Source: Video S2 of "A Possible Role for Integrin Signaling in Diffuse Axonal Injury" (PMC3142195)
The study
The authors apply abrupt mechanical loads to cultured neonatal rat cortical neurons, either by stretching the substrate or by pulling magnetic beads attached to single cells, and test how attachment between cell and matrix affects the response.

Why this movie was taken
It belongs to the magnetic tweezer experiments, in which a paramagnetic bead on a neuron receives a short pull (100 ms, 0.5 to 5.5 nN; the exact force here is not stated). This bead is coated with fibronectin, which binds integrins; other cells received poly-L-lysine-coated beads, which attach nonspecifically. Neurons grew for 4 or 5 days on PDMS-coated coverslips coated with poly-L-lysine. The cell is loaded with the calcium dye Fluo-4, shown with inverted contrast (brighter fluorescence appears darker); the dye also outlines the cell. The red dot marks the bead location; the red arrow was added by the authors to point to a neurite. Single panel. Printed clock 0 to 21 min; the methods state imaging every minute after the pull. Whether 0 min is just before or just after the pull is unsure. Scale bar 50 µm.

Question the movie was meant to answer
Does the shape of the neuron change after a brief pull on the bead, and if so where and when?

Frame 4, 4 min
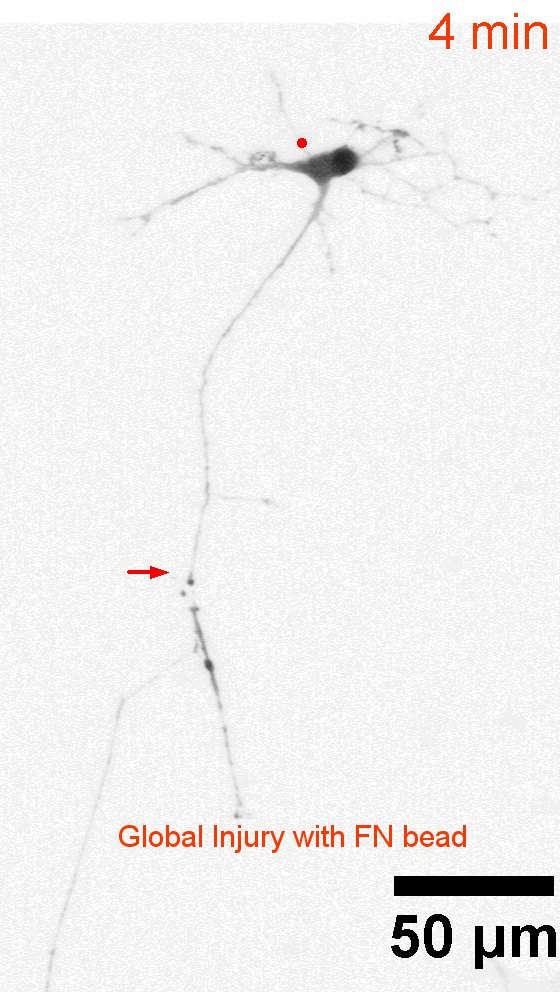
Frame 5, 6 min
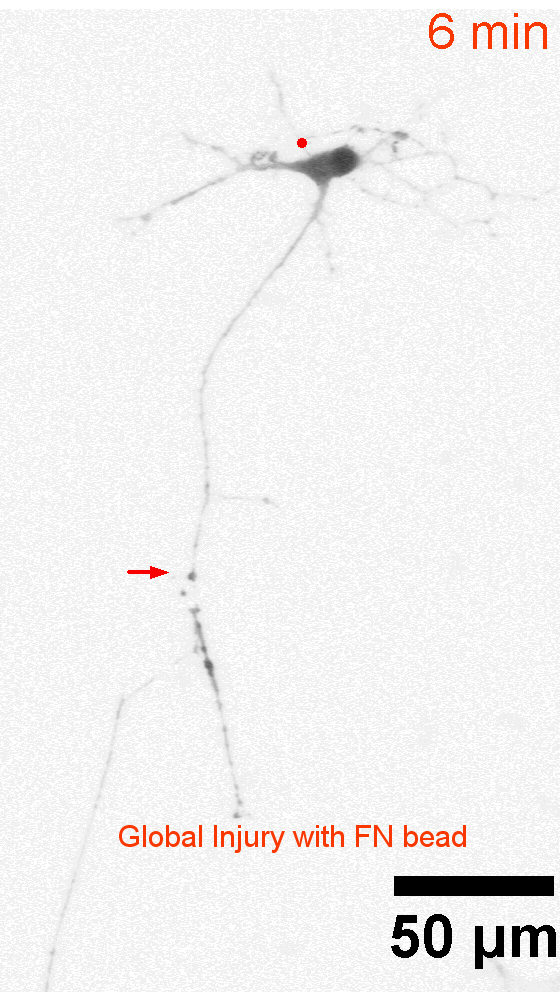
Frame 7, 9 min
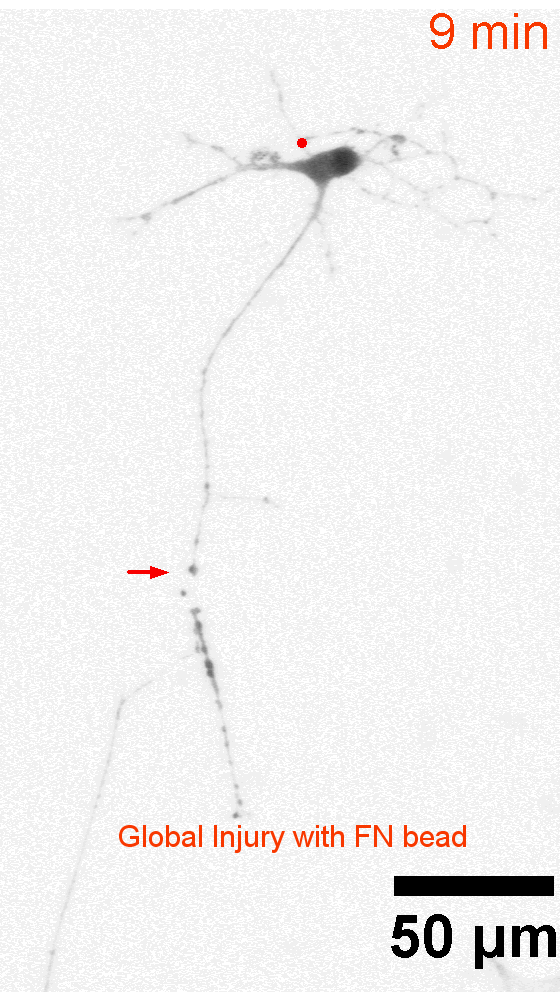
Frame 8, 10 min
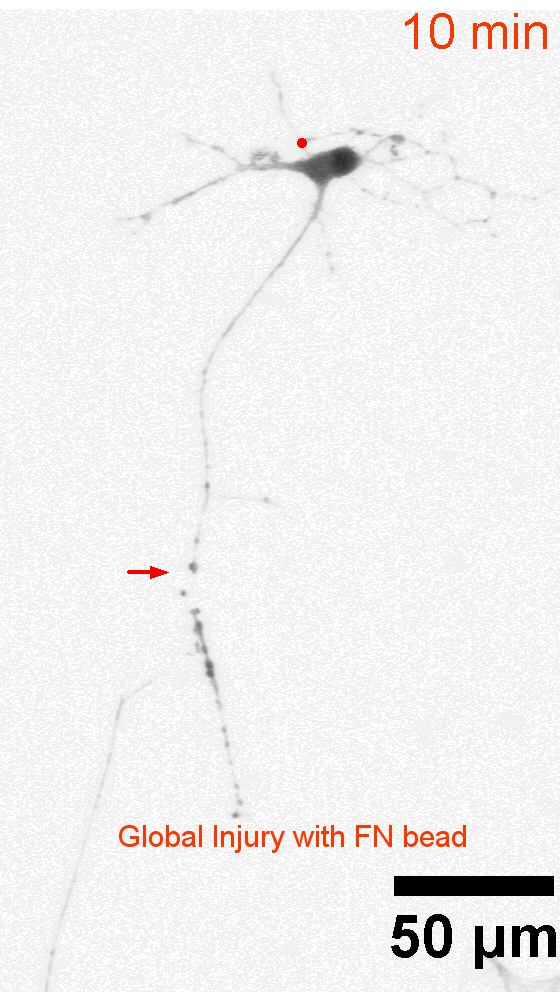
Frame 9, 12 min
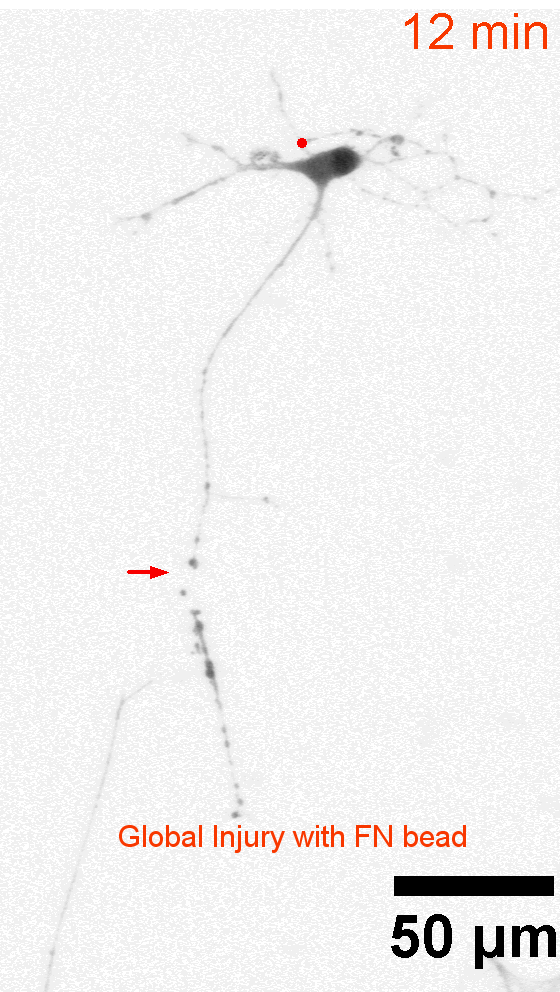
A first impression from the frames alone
Slow creep, then one sudden recoil, then near arrest: delayed fracture kinetics many minutes after a 100 ms load. Seen: the swelling creeps about 2 µm or less per interval from 6 to 12 min, jumps about 5 µm between 12 and 13 min, then the gap widens only 1-2 µm by 21 min. Inference: a residual strand or adhesion carried tension until it failed, so the final separation is driven by the axon's own contractility and not directly by the bead pull. The pull, if causal, would only have started progressive weakening. The 13 to 21 min interval has no new images, so the arrest is judged from its end points.

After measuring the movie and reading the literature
Sudden axon recoil is probably a timing artefact
In one neuron the broken end of a nerve fibre seems to snap back between two pictures, but the movie repeats the second picture five times and the paper's own figure dates it several minutes later, so most of the apparent snap is probably ordinary gradual pulling back.

No raw time stamps, drug test or fast imaging exist for this cell, so neither the exact kinetics nor their cause can be settled. The evidence is one break in one neuron.

After a brief pull on a bead near the soma, the long axon comes apart far from the bead. The first reader saw its soma-side end creep, jump and stop, and inferred that a tensed strand failed and the axon recoiled.

The positions are right. Relative to a free dot, the swelling sits at 5.9, 8.0, 8.8 and 9.9 µm at printed 6 to 12 min, then 14.6 µm in the next image and 16.1 µm in the last. Landmarks and sharpness exclude drift and defocus.

The timing is not secure. Only 10 of 15 frames are different images, and the post-jump image is shown five times, from clock 13 to 19 min. Fig 3J shows the same cell: the pre-jump image matches its 15 min panel and the post-jump image its 20 min panel. At 15 min the movie has already jumped and the figure has not. Dating the image by its last copy, 19.5 min, turns the step into a line of 0.67 µm/min, R2 0.999 against 0.86 on the printed clock.

An independent test supports later dating. In 5 of 5 regions with usable signal, including dendrites beyond the soma, 46-72% of the change between frames 9 and 15 is already present in frame 10; the printed clock predicts 17%. The same measure on an earlier interval gives roughly the expected value. This suggests about 16-18.5 min, at which the step shrinks from 4.8 times the earlier speed to 1.75-1.1 times.

Some results do not fit a perfectly steady motion. That date is earlier than 19.5 min; Fig 3J's labels give uneven rates of 0.74, 0.38, 0.95 and 0.29 µm/min; and three of five dendritic beads brightened little at the jump. A modest acceleration may remain, and a whole-cell event could mimic missing time.

The recoil mechanism is also weakened because the visible strand had faded to background by 12 min, before the jump, although a dimmer tether is possible. Shortening is concentrated between the end swelling and its neighbouring bead.

The authors report the retraction without kinetics. The nearest other paper opened, PMC6811664, reports disconnection within 30 min of stretching cortical axons. Nothing biological is left as new. I put mis-dating as the source of most of the step at about 85%; original time stamps would settle it.

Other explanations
1. True sudden recoil within 12-13.5 min, about 8%. For: the printed clock. Against: Fig 3J labels, change in 5 of 5 regions, and the visible strand had faded to background by 12 min (mid-gap -5.9, background -5.9 +/- 1.9; 4.3 at 4.5 min). A tether below Fluo-4 detection is not excluded. Shortening is local: swelling to next bead 7.3 to 3.7 µm, the node moving 1.8 px toward the break, the next bead 3.4 px away from it.
2. A whole-cell event between frames 9 and 10 (calcium or contraction), about 6%. For: it also explains simultaneous change in all regions. Against: soma shift only 0.2 px, soma sum 124,718 to 126,741; Fig 3J labels.
3. Drift, registration or focus, about 1%: landmarks and dot width.
A moderate acceleration (up to about 1.75 times) combined with mis-dating is included in the best explanation. Contractility, elastic relaxation and degeneration cannot be separated as drivers.

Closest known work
PMC3142195 (opened): same cell; retraction and failure reported, no kinetics.
PMC6811664 (opened at passages): nearest other paper. Stretched mouse cortical axons show beads and secondary disconnection within 30 min. Same: delayed separation after a brief load. Different: stretch, not a bead pull; no tip tracking in the passages read.
PMC7563147 (opened at passages): review of myosin II in axonal tension and retraction; general driver only.
PMC3907036, PMC8785443, PMC10090399 (titles and abstract openings only).
Left as new: no biological claim; only that Video S2 and Fig 3J disagree about time.

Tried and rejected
Drift and focus as causes. Registration in a check and soma brightness there: contaminated by the fixed bead dot and caption, redone in a check. Correlation change per region: dominated by noise in dendrites and proximal axon, replaced by the noise-corrected progress measure; proximal axon (0.52) and bottom-left branch (0.81) had too little signal to count. S3 clock against Fig 3K: they seem to differ by eye, not measured. Elastic-recoil fit: not tried, since the only fast interval has an uncertain date.

